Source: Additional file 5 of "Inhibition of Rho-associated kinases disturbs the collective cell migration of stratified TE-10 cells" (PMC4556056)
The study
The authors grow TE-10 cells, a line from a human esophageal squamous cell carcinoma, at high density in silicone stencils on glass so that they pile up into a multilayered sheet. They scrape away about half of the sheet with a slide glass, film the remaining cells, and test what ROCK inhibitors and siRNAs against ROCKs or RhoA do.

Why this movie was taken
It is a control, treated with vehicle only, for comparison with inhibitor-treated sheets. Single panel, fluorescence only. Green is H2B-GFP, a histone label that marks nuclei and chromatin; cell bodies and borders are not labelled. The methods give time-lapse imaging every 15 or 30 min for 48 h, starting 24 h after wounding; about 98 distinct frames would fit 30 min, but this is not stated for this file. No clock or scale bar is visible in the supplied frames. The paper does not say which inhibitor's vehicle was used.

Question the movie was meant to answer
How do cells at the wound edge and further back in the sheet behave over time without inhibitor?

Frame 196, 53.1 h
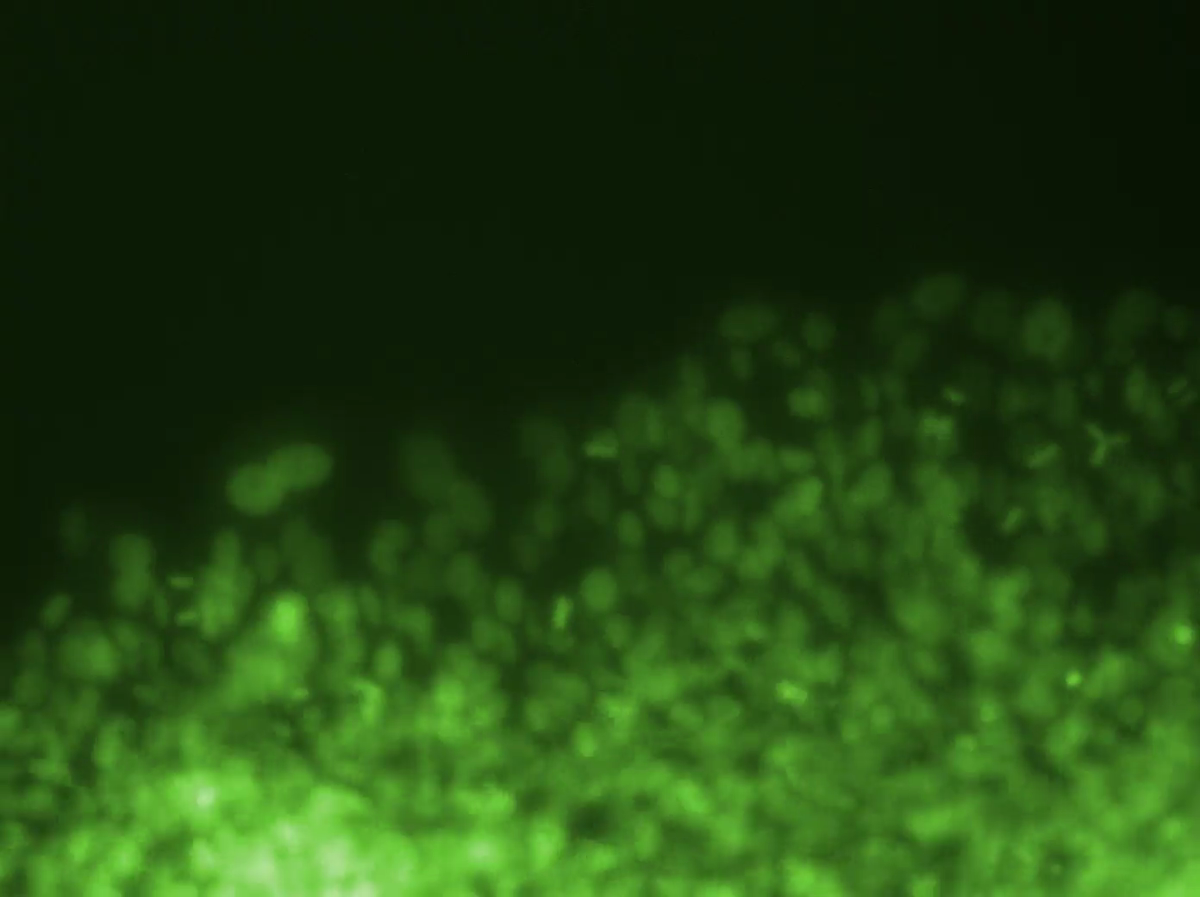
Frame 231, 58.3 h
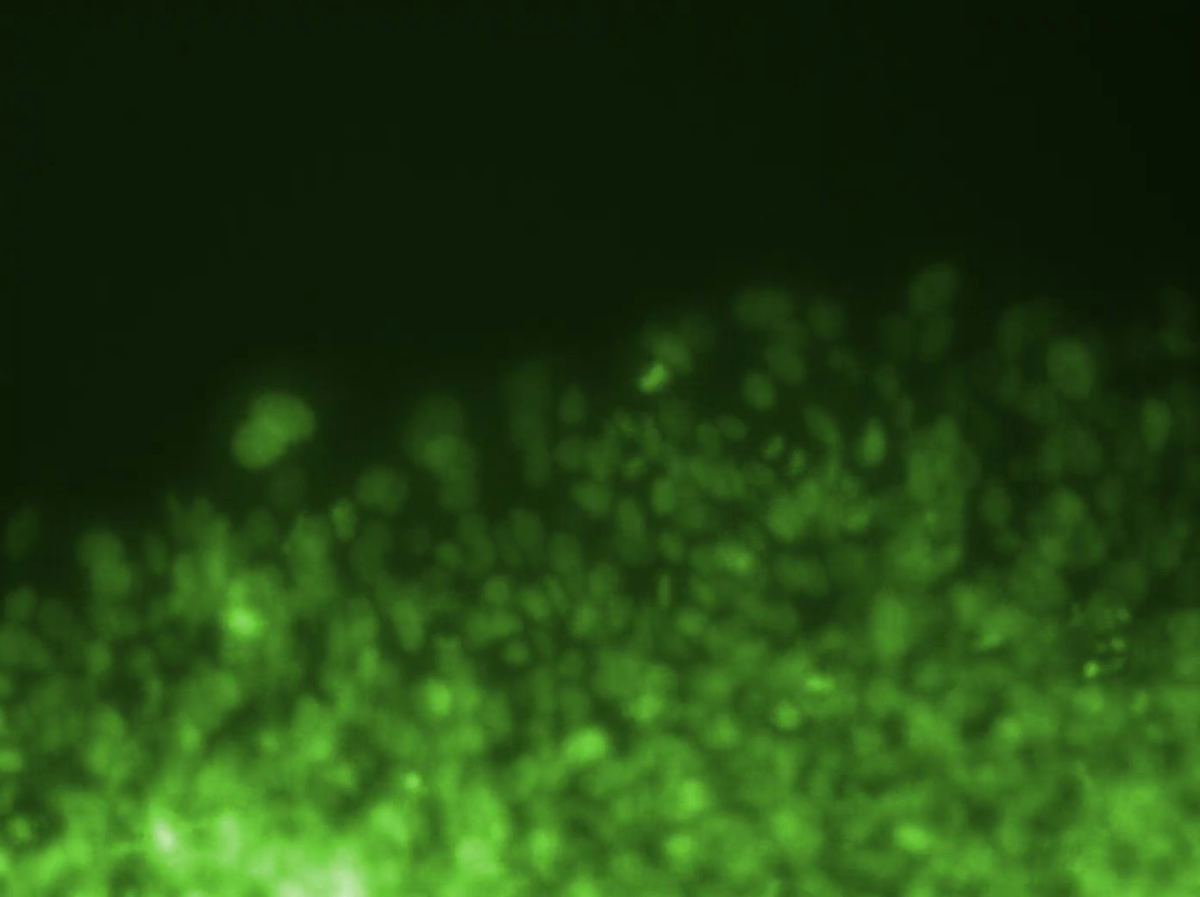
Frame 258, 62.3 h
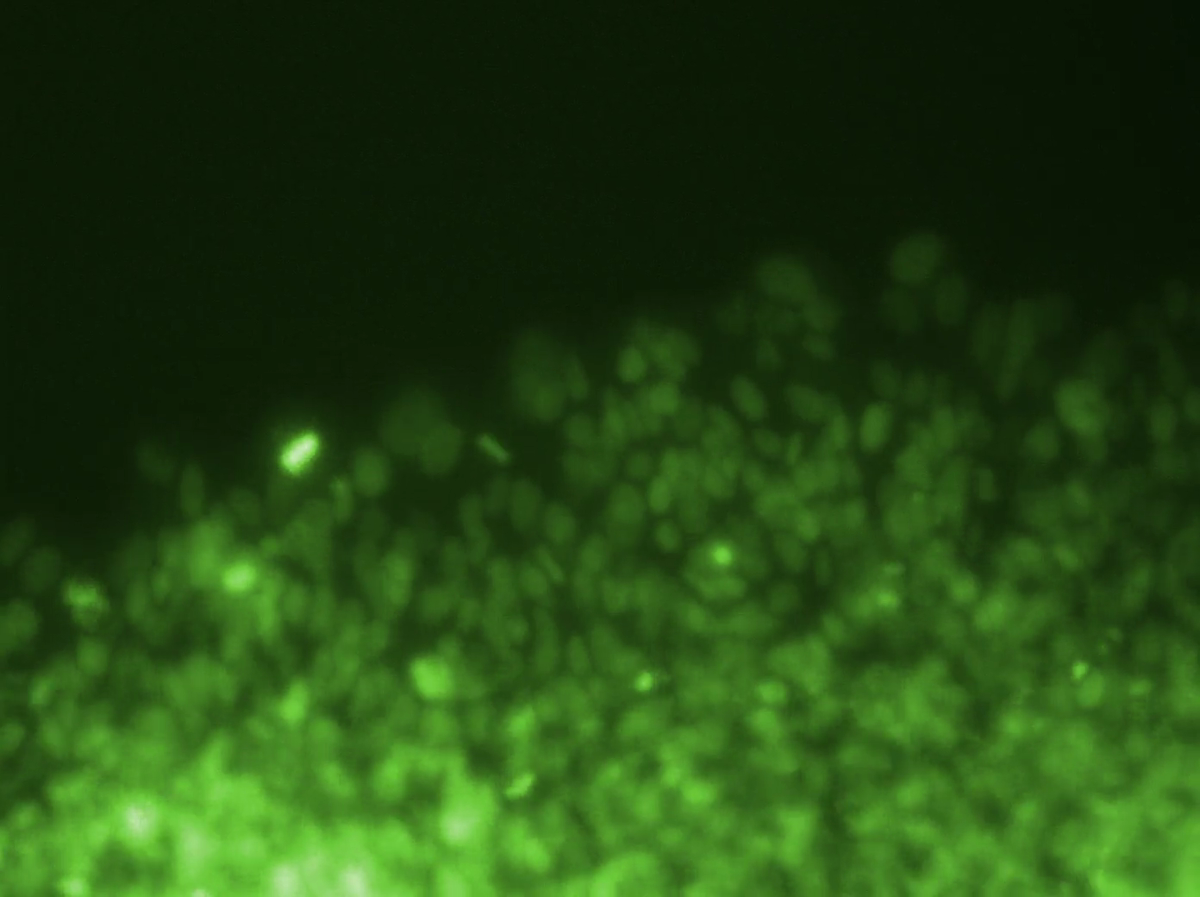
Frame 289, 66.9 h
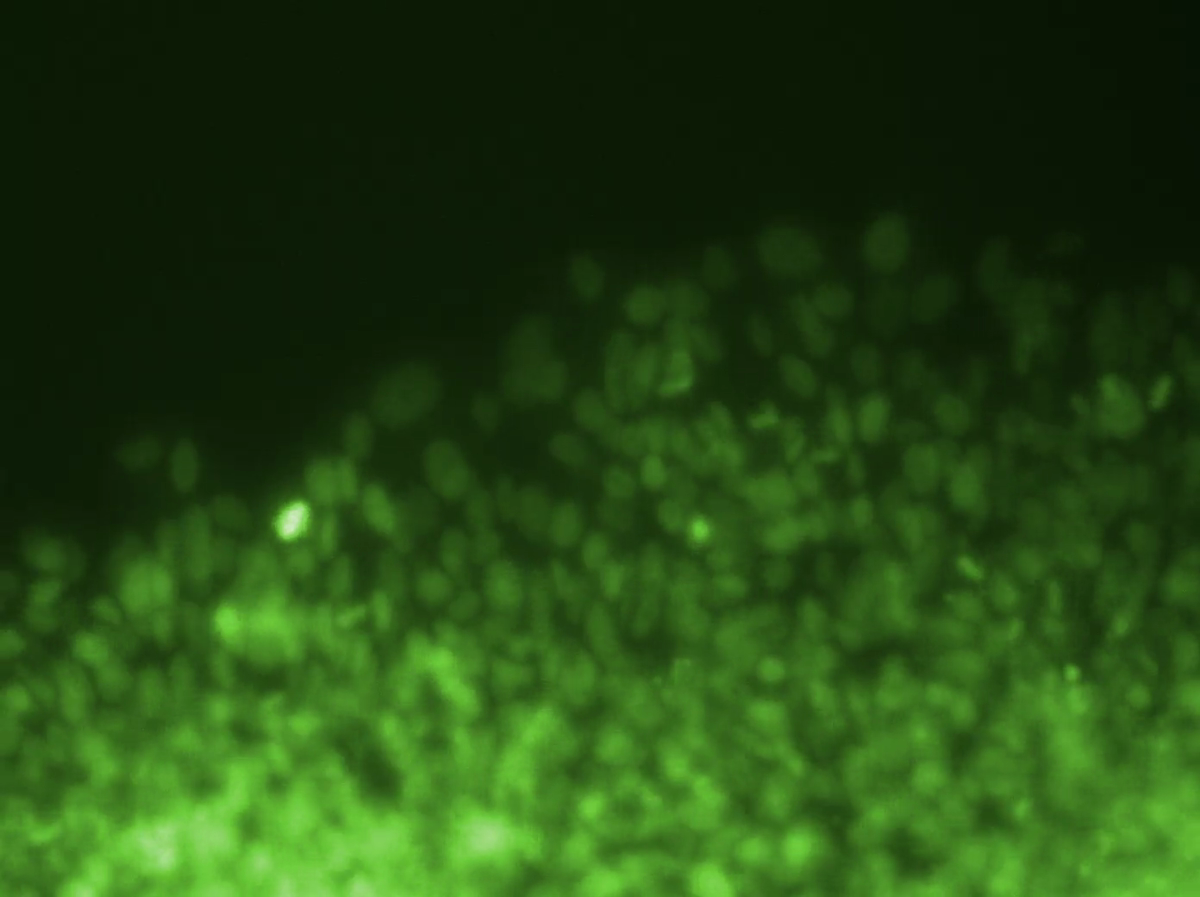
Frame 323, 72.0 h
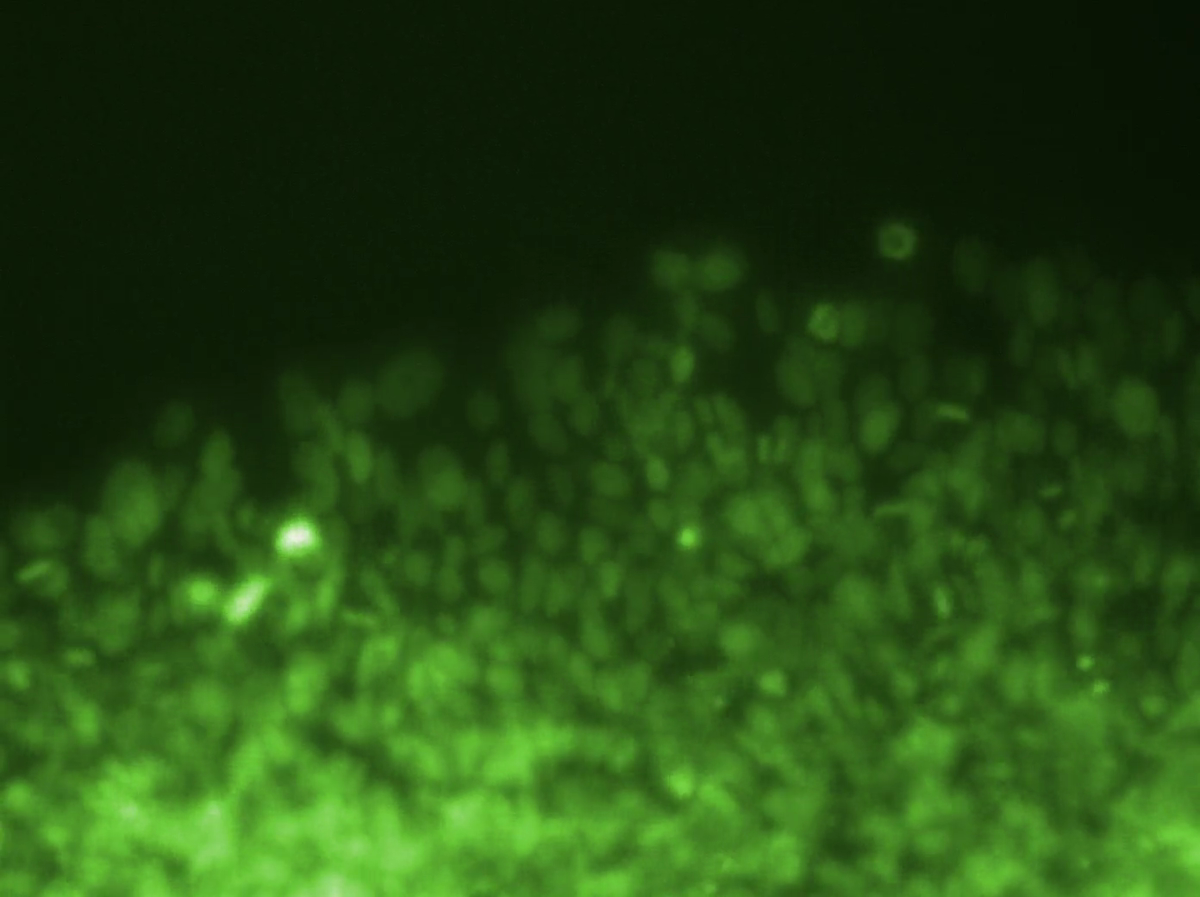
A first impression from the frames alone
Binucleate leader condenses both nuclei into one chromatin mass, then stays condensed for over 12 h without dividing. Frames: two pale touching nuclei at 58.3-58.9 h are replaced by one very bright mass at 59.6 h. It is lobed at 61.0 h, bar-like at 62.3 h, then compact and turning until 72.0 h, with no separated daughters, while nearby plates split within about an hour. Knowledge: nuclei in a shared cytoplasm usually condense together, and an unsatisfied spindle checkpoint can hold a cell in mitosis for many hours. Inference: a binucleate cell with a doubled chromosome set reaches mitosis at the very front and arrests there. Late death is the main alternative. An unperturbed vehicle-treated leader failing mitosis is not explained by the background.

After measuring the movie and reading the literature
Two-nucleus edge cell that did not divide
In an untreated control sheet, one large edge cell with two nuclei packed all its DNA into one mass, rounded up as if to divide, and showed no division in the last 12 or so hours of the film, while three oversized edge cells in sister films divided within about 1.5 to 4.5 hours; whether it was still alive at the end is not known.

What cannot be tested comes first: there is one cell, no marker of membrane, spindle, cyclin or death, and the film ends at 72 h. Living arrest to the end is therefore not established.

What is seen is clear. A large cell with two touching nuclei sits at the front of this vehicle-treated TE-10 sheet from the first image and keeps both for about 34 h. Between two consecutive distinct images, near 58.5 h, both vanish into one bright mass. The file repeats images; after removing repeats the step is about 30 min. GFP around the cell barely changes (382k to 390k) while area falls from 3021 to 1173 px, so the mass holds both nuclei. It stays condensed for at least 12.5 h with no daughters or break-up.

The phase-contrast movie of the same field, Additional file 4, supplies the outline the first reader lacked. A broad lamella retracts after condensation and, by about 63 h, one large, smooth, round cell encloses the GFP mass. With the lobed, then bar-like chromatin at 61-62 h, this looks like mitotic rounding of one binucleate cell rather than two neighbours or ordinary apoptosis.

Two results cut against a continued living arrest. From 64-66 h the chromatin is rounder, and at 66-67 h the phase outline becomes smaller and unclear, partly beside a bright neighbour. Death in mitosis fits at least as well for the later hours.

Failure to divide is unusual here. Four of four clear plates near the edge split, three in 1-1.5 h and one in about 3 h. Three of three oversized or clustered edge nuclei followed in sister movies also divided: file 7 (vehicle) through a three-armed plate in about 4.5 h, file 9 (control siRNA) through a Y-shaped plate into three masses in about 1.5 h, and file 20 (ROCK siRNA) through a cross into several masses in about 2 h. They are not proven binucleate, but large size alone does not stop division. One single nucleus in file 13 (Y27632) condensed for about 25 h and ended as a compact ball, so long condensation is not special to binucleate cells.

Checkpoint activity, doubled ploidy and origin are untested inferences. In the parts of the source paper examined, mitoses are counted and very bright edge nuclei appear unlabelled in Additional file 3, but no such cell is described. Binucleate mitosis and half-day tetraploid arrest under a drug are known. This is one real example of a known kind, of modest interest.

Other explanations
1) Mitotic entry, hours of delay, then death in mitosis with a compact corpse: about 45%. For: chromatin rounding after 64 h, smaller unclear phase outline at 66-67 h, file 13 object. Against: chromatin area does not fall and nothing fragments. 2) Apoptotic or pyknotic condensation at 58.5 h with no mitosis: about 10%. For: abrupt, very bright, protrusion lost. Against: GFP conserved, bar-like stage, smooth slow rounding without blebs. 3) Two separate touching cells, one lost: about 5%. Against: joined 34 h, one-step condensation with conserved signal, one round outline. 4) Repeated frames, focus or display artefact: under 2%; repeats removed, and sharpness elsewhere in the field stayed 5.0-6.9. 5) Light damage as a cause of the block: not excluded; neighbours divide. Remainder (about 35-40%): living arrest to the end.

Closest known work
Nearest, opened: PMC10257419 (passages): untreated tetraploid HAP1 divide in about 30 min; with a CENP-E inhibitor they average 713 min in mitosis, then cohesion fatigue, death or slippage. Same: half-day failed mitosis. Different: needed a drug. PMC3208627 (passages): cytochalasin-made binucleate cells; 86-91% of cancer-line cells entered mitosis, multipolar division common, death rare. Same: binucleate mitotic entry. Different: induced, no such arrest in the passages read. PMC5355243 (passages): asbestos-induced binucleate cells divide bipolar or multipolar. PMC5438690 (only the abstract opening seen): binucleate cells and unsuccessful mitosis in tumour spheroids. Left as new: only the setting, one undrugged binucleate cell at a migrating carcinoma sheet's edge. The searches returned no such case, which is weak evidence of absence.

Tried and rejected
Automatic tracking of bright objects for mitotic durations picked up interphase nuclei and debris; its histogram was not used. Comparing the pair's H2B signal with front-row nuclei returned no match for the pair and fragments among singles, so ploidy is unmeasured. The bright triangular, later round cell in file 4 was first taken for this cell; the overlay puts the GFP mass in the larger, paler round neighbour. Aperture sums after about 62 h are contaminated by neighbours. Rounding of the mass alone was not taken as death, since a tilted plate looks the same. The wording that binucleate edge cells have variable fates was dropped: the comparison cells are oversized or clustered nuclei, not proven binucleate.

